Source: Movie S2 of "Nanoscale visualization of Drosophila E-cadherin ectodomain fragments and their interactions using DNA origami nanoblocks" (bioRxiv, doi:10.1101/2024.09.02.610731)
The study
The authors anchor purified ectodomains of Drosophila E-cadherin, a cell-cell adhesion protein, to block-shaped DNA origami and image them by electron microscopy and high-speed atomic force microscopy (HS-AFM). No cells are present; the protein was made in Drosophila S2 cells.

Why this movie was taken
It follows neighbouring ectodomain molecules on one nanoblock in solution. The block (about 120 × 20 × 10 nm) has five biotin-streptavidin sites about 21.5 nm apart along one long side. Each molecule is the whole wild-type ectodomain, attached through a biotinylated SNAP-tag at its membrane-proximal end, leaving the membrane-distal end untethered. The sample lies on APTES-coated mica in buffer with 4 mM calcium at 25°C. Single HS-AFM panel, tapping mode; there is no fluorescent marker, and in the orange scale brighter normally means higher. Field 60 × 60 nm (file 122 × 122 pixels, about 0.5 nm per pixel); 0.3 s per frame, 13 frames, printed clock 0 to 3.6 s. Structures are not labelled in the frames.

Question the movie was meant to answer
How do neighbouring ectodomains on the same nanoblock behave relative to each other over time?

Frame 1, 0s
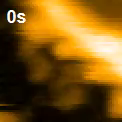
The system is adhesion protein without its cells: neighbouring wild-type Drosophila E-cadherin ectodomains held on a DNA origami block, which stands in for the membrane. In a fly epithelium, E-cadherin molecules on one cell bind those on the next (trans), and neighbours on the same membrane may also associate (cis). In other work, AFM shows the ectodomain as a tall membrane-proximal globule and a lower, folded strand of cadherin repeats about 3 nm high, bending near the EC2-EC3 linker, which lacks calcium-binding residues (PMC8325961). Here the SNAP-tag fixes the globule's end, so the strand can swing. The experiment asks whether neighbours move independently or meet and associate.

At the start, the tall diagonal ridge is probably the block. Knobs roughly 17 nm apart along its flank are probably successive anchor sites, each streptavidin plus an ectodomain's globule. Two lower lobes beyond them are probably the distal strands of two ectodomains lying over the mica, about 21 nm apart. The farther lobe joins a knob through a curved neck, and only a shallow dip separates that neck from the nearer lobe. The two may be close or touching, but one frame cannot distinguish binding from chance overlap, tip broadening or motion during the scan. APTES-mica may also hold the protein down, and domain identities remain unresolved.

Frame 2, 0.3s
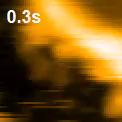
One ectodomain has rearranged while its neighbour stayed nearly still, so the two are not moving as a rigid pair. The lobe farther along the block has left its previous place, and low material now lies directly against the steadier lobe, their centres roughly 10 nm apart instead of about 20 nm. Probably the untethered distal part of the second molecule swung toward its neighbour, pivoting on its SNAP-tag anchor or a flexible inter-repeat linker; thermal motion would easily do this within 0.3 s. The link is inferred, because the material could instead be another segment of either molecule.

Brief streaks, each about one scan line tall, now cross the area near the vacated position. They suggest that something loosely held is moving faster than the frame is built up, perhaps protein lifting off the mica, though tip contact could also have dislodged it. The closeness permits cis contact but does not show binding; a contact that persists while both molecules move would be stronger evidence.

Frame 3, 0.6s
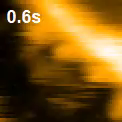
The mobile ectodomain now seems to be in two places: part of it bridges to its neighbour while its far end searches beyond. The material that lay against the steadier molecule at 0.3 s has widened into a continuous low sheet, nearly as tall as the lobe itself, which reaches the block's flank and fills the bare patch that lay next to it. The steadier molecule keeps its place.

Beyond the sheet, a patch of broken streaks has returned to the place where the second lobe lay at 0 s, closer to the block than the streaks at 0.3 s. Probably the untethered distal end is swinging back over its old position about its anchor or a flexible linker, changing position within a single scan, so it is caught only in fragments. The tip may be pushing it as well.

The compact pairing has changed shape but the two molecules have stayed joined by low material, so a contact may be persisting. One molecule spread on the APTES-mica would look the same, and the steadier molecule may simply be stuck there, so its stillness need not reflect its own stiffness.

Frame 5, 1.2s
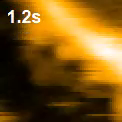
The two ectodomains now look like a settled part and a restless part: low protein around the steadier molecule holds its place, while something beyond it keeps moving. The sheet between that molecule and the block persists through 1.2 s with nearly the same outline. Material that lasts this long is probably settled protein, held by the mica, by the neighbour or by both, not just a swinging segment caught in fragments.

At 0.9 s the restless part showed as two bands just outside the steadier molecule's far end, about 10 nm from the streaks of 0.6 s and taller than the sheet, so it had probably risen off the mica and swept past its neighbour. The ground near the block's edge was then almost bare. By 1.2 s the bands are gone, low material again joins the sheet to the block's edge, and only a thin streak remains farther out, nearer the second lobe's starting place. This back-and-forth of roughly 10 nm fits a tethered distal segment exploring by thermal motion, perhaps nudged by the tip.

The lasting sheet could be the two molecules in cis contact, but one molecule lying flat on APTES-mica would look the same. The second lobe has not re-formed as a separate, compact body.

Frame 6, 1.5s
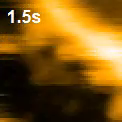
The settled protein holds its shape while mobile material appears on its other side. The sheet beside the steadier molecule keeps nearly the same outline, though the low gap between it and the block is deepening, strengthening the view that it is adsorbed to the APTES-mica or held in a stable contact.

A band about 10 nm wide now runs outward from the block's flank, beside the knob where the steadier molecule seems to be anchored, over mica that was bare at 1.2 s. It stands taller than the sheet and has abrupt edges along scan lines, so it probably came and went within tens of milliseconds. It reaches the edge of the field, so its far end is not seen. It could be a distal segment swinging up from the steadier molecule, an ectodomain on another anchor site, or loose protein caught by the tip.

On the original restless side, the streaks have almost all gone and the link to the block has thinned, the quietest moment there so far. A faint low spot at the second lobe's old place was already visible at 0.9 s, so it is probably something resting on the mica rather than the mobile end. That end has probably moved out of reach, joined the sheet or is moving too fast to trace. The two sides changed together, but nothing shows one molecule crossing between them.

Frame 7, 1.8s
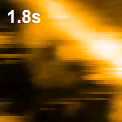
Mobile protein is now active on both sides of the settled sheet, which keeps nearly the same outline and the low gap beside the block. On the original restless side, thin streaks return in a staggered row reaching outward from near the block, crossing ground that was almost empty at 1.5 s. A distal segment is probably swinging through this space again, present for only a line or two, about milliseconds, at a time. The scan could also be cutting through one flickering, extended molecule, so the row need not trace its path.

On the other side, the band has broken into separate streaks but occupies roughly the same place. Its recurrence makes a passing loose protein, suggested at 1.5 s, less likely than something tethered or weakly held there. Activity on both sides within one scan favours separate mobile segments, though lines are recorded at different moments. Neither visibly drags the sheet, so nothing here shows a cis pair moving together.

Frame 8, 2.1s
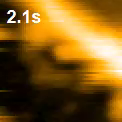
The material joining the two ectodomains has tightened from a sheet into a narrower bar, so the link between them is now at its clearest. The bar is about 6 nm thick and slightly taller than the sheet of 1.8 s. It runs almost evenly from the steadier lobe to the next knob but one on the block, with a sharper bare gap behind it. This is the shape expected if the neighbour's strand reaches across and touches the steadier molecule, although a strand of one molecule lying on the mica would look the same.

The staggered streaks are gone from the ground beyond. Low material now also runs from the bar's far end along the block's edge, much as at 1.2 s. The restless distal segment has probably drawn back toward the block, settled into the bar, or slipped out of the scan's reach; thermal motion and tip contact remain hard to separate.

On the opposite side, the broken streaks have mostly consolidated into one band lying slightly closer to the block's flank, with only a faint streak left beyond it. Its third appearance supports something tethered or weakly held there. The steadier lobe does not visibly follow it, so coupled movement remains unsupported.

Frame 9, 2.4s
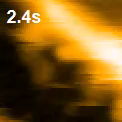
The link between the two ectodomains has broken: the steadier molecule stays where it was as a compact lobe, while the material that ran from it toward the mobile neighbour has gone. The bare gap beside the block now opens through that space, crossed only by a thin streak a line or two tall. In the same scan, low material appears farther along the block, between the next two knobs, over mica that was bare at 2.1 s. It ends in an abrupt step, so it was probably still moving during the scan. The simplest reading is that the neighbour's distal part let go of the steadier molecule and swung back to its own side. One molecule's own segment unfolding from the lobe remains possible.

The joined material had lasted at least 1.5 s, and its parting within about one frame interval left the steadier lobe in place to within about 1 nm. That fits unbinding of a reversible contact between neighbours, but release from APTES-mica or a push by the tip would look alike.

On the opposite side, the band has shrunk to a faint streak near the block.

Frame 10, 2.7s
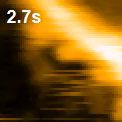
The neighbour's freed segment is now probably swinging rapidly through the space between the steadier ectodomain and the block. At 2.4 s that gap held one main streak; now it holds a stack of them, alternating with bare lines, so protein is there for only milliseconds at a time. Some streaks reach the steadier lobe, whose near edge is broken up although its body stays in place. The segment may be touching it repeatedly without re-forming the sheet, or part of that lobe may be loosening too. Tip contact could drive either.

The low material beside the block has lasted and spread slightly outward, and most of it is smooth. This corrects my 2.4 s reading that it was mainly moving: much of it is probably protein now resting on the mica, perhaps the neighbour's anchored part, with a mobile end producing the streaks.

On the opposite side, the streak has almost vanished. Brief encounters fit better here than a lasting cis pair.

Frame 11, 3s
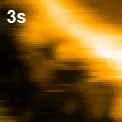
The neighbour's mobile segment has gone quieter beside the steadier ectodomain. The stack of streaks that filled the gap at 2.7 s has given way to a mostly bare patch about 10 nm wide, with two thin streaks along its outer margin. The segment has probably moved out of reach or settled against protein already on the mica. The low, smooth material beside the block keeps its place, which strengthens the idea that part of the neighbour is resting there.

The steadier lobe has regained a smooth near edge, so its raggedness at 2.7 s was probably passing contact or scan disturbance rather than the lobe coming loose. A narrow strip of low material now links it to the block, and this could be its own route to its anchor or a brief touch from the neighbour.

Far from the block, material at the field's edge is stronger than at 2.7 s, but it has flickered there since the start and was stronger at 0 s. It is probably unrelated protein at the edge of view, not a response to the neighbours. The two bodies remain separate, with no sheet re-formed.

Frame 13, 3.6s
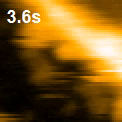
The neighbour's mobile segment resumes its searching, so its quiet at 3 s was only a pause. At 3.3 s a burst of thin streaks fills the space between the steadier ectodomain and the low material beside the block, reaching farther from the block than at 2.7 s. By 3.6 s most have faded, leaving a few that touch the lobe's near edge. Each lasts only a line or two, which fits a tethered, flexible segment in thermal motion, perhaps nudged by the tip.

The strip joining the steadier lobe to the block at 3 s is lost by 3.3 s, so it was more likely a brief touch than that molecule's lasting route to its anchor. The lobe and the neighbour's low material both keep their places and remain separate.

Over the movie, the neighbours change from joined to apart: low material connects them up to 2.1 s, the link breaks at 2.4 s, and afterwards they meet only in brief touches. One cycle of binding and unbinding is the simplest account, but holding and release by APTES-mica or the tip is not excluded.

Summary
Wild-type E-cadherin ectodomains, fixed to the block at their membrane-proximal ends, apparently reach out with their free distal strands, meet a neighbour and part again. Assigning features to particular molecules is an inference, because nothing is labelled. Knobs roughly 17 nm apart along the block are probably the anchor sites with the tall globules. At 0 s two low lobes, probably distal strands, lay about 21 nm apart, with low material between them. By 0.3 s the farther lobe had left its place and material lay against the steadier one. From 0.6 to 2.1 s a low sheet joined the steadier lobe to the block's flank, tightening to a narrow bar at 2.1 s, while brief streaks came and went beyond it. A separate mobile band appeared on the opposite side at 1.5–2.1 s, then shrank. At 2.4 s the link broke, and low protein appeared farther along the block in the same scan and stayed. Streaks filled the gap at 2.7 s, thinned at 3 s, returned at 3.3 s and mostly faded by 3.6 s. The two settled bodies ended separate.

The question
The neighbours seem to join, stay joined for at least 1.5 s, and separate. The authors title the movie binding and unbinding of neighbouring ectodomains, and the sequence fits: approach at 0.3 s, a continuous link at 0.6–2.1 s, a break at 2.4 s with material turning up on the neighbour's own side, then only brief touches (2.7 and 3.3–3.6 s). The steadier lobe moves by only about 1 nm throughout, so the neighbour does nearly all the visible moving and no frame shows the two travelling together as a pair. The frames alone do not prove a specific bond: one molecule lying on APTES-mica, or chance overlap, could look alike. One block, 13 frames, unresolved domains and possible tip pushing leave the contact's chemistry and its cis geometry open.

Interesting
First, mobility is uneven: the lobe holds its place from 0 to 3.6 s while its presumed neighbour roams. This could mean one molecule is stuck to the mica, or that E-cadherin has stiff and flexible parts. I am confident of the difference, not its cause. Changing the surface chemistry and tagging the distal end would test it.

Second, streaking comes in bursts, strong at 2.7 and 3.3 s but weak at 1.5 and 3 s. In the companion movie of one extending and shrinking distal portion (Movie S1), a lobe is likewise replaced by thin streaks, so streaking need not involve a neighbour. A hinge at the EC2-EC3 linker, which lacks calcium-binding residues (PMC8325961), might alternate between free and docked states, though tip contact is equally plausible. My confidence is low. Varying tapping force, scan rate and calcium, and stiffening the linker by mutation, would help.

Third, the break at 2.4 s and the arrival of low protein beside the block fall in one scan, and that protein stays through 3.6 s. Releasing a neighbour might let a molecule refold or settle nearer its own anchor. The coincidence is visible, but that the same protein moved is a guess. Many repeats, compared with single-ectodomain blocks and wider anchor spacing, would test it.

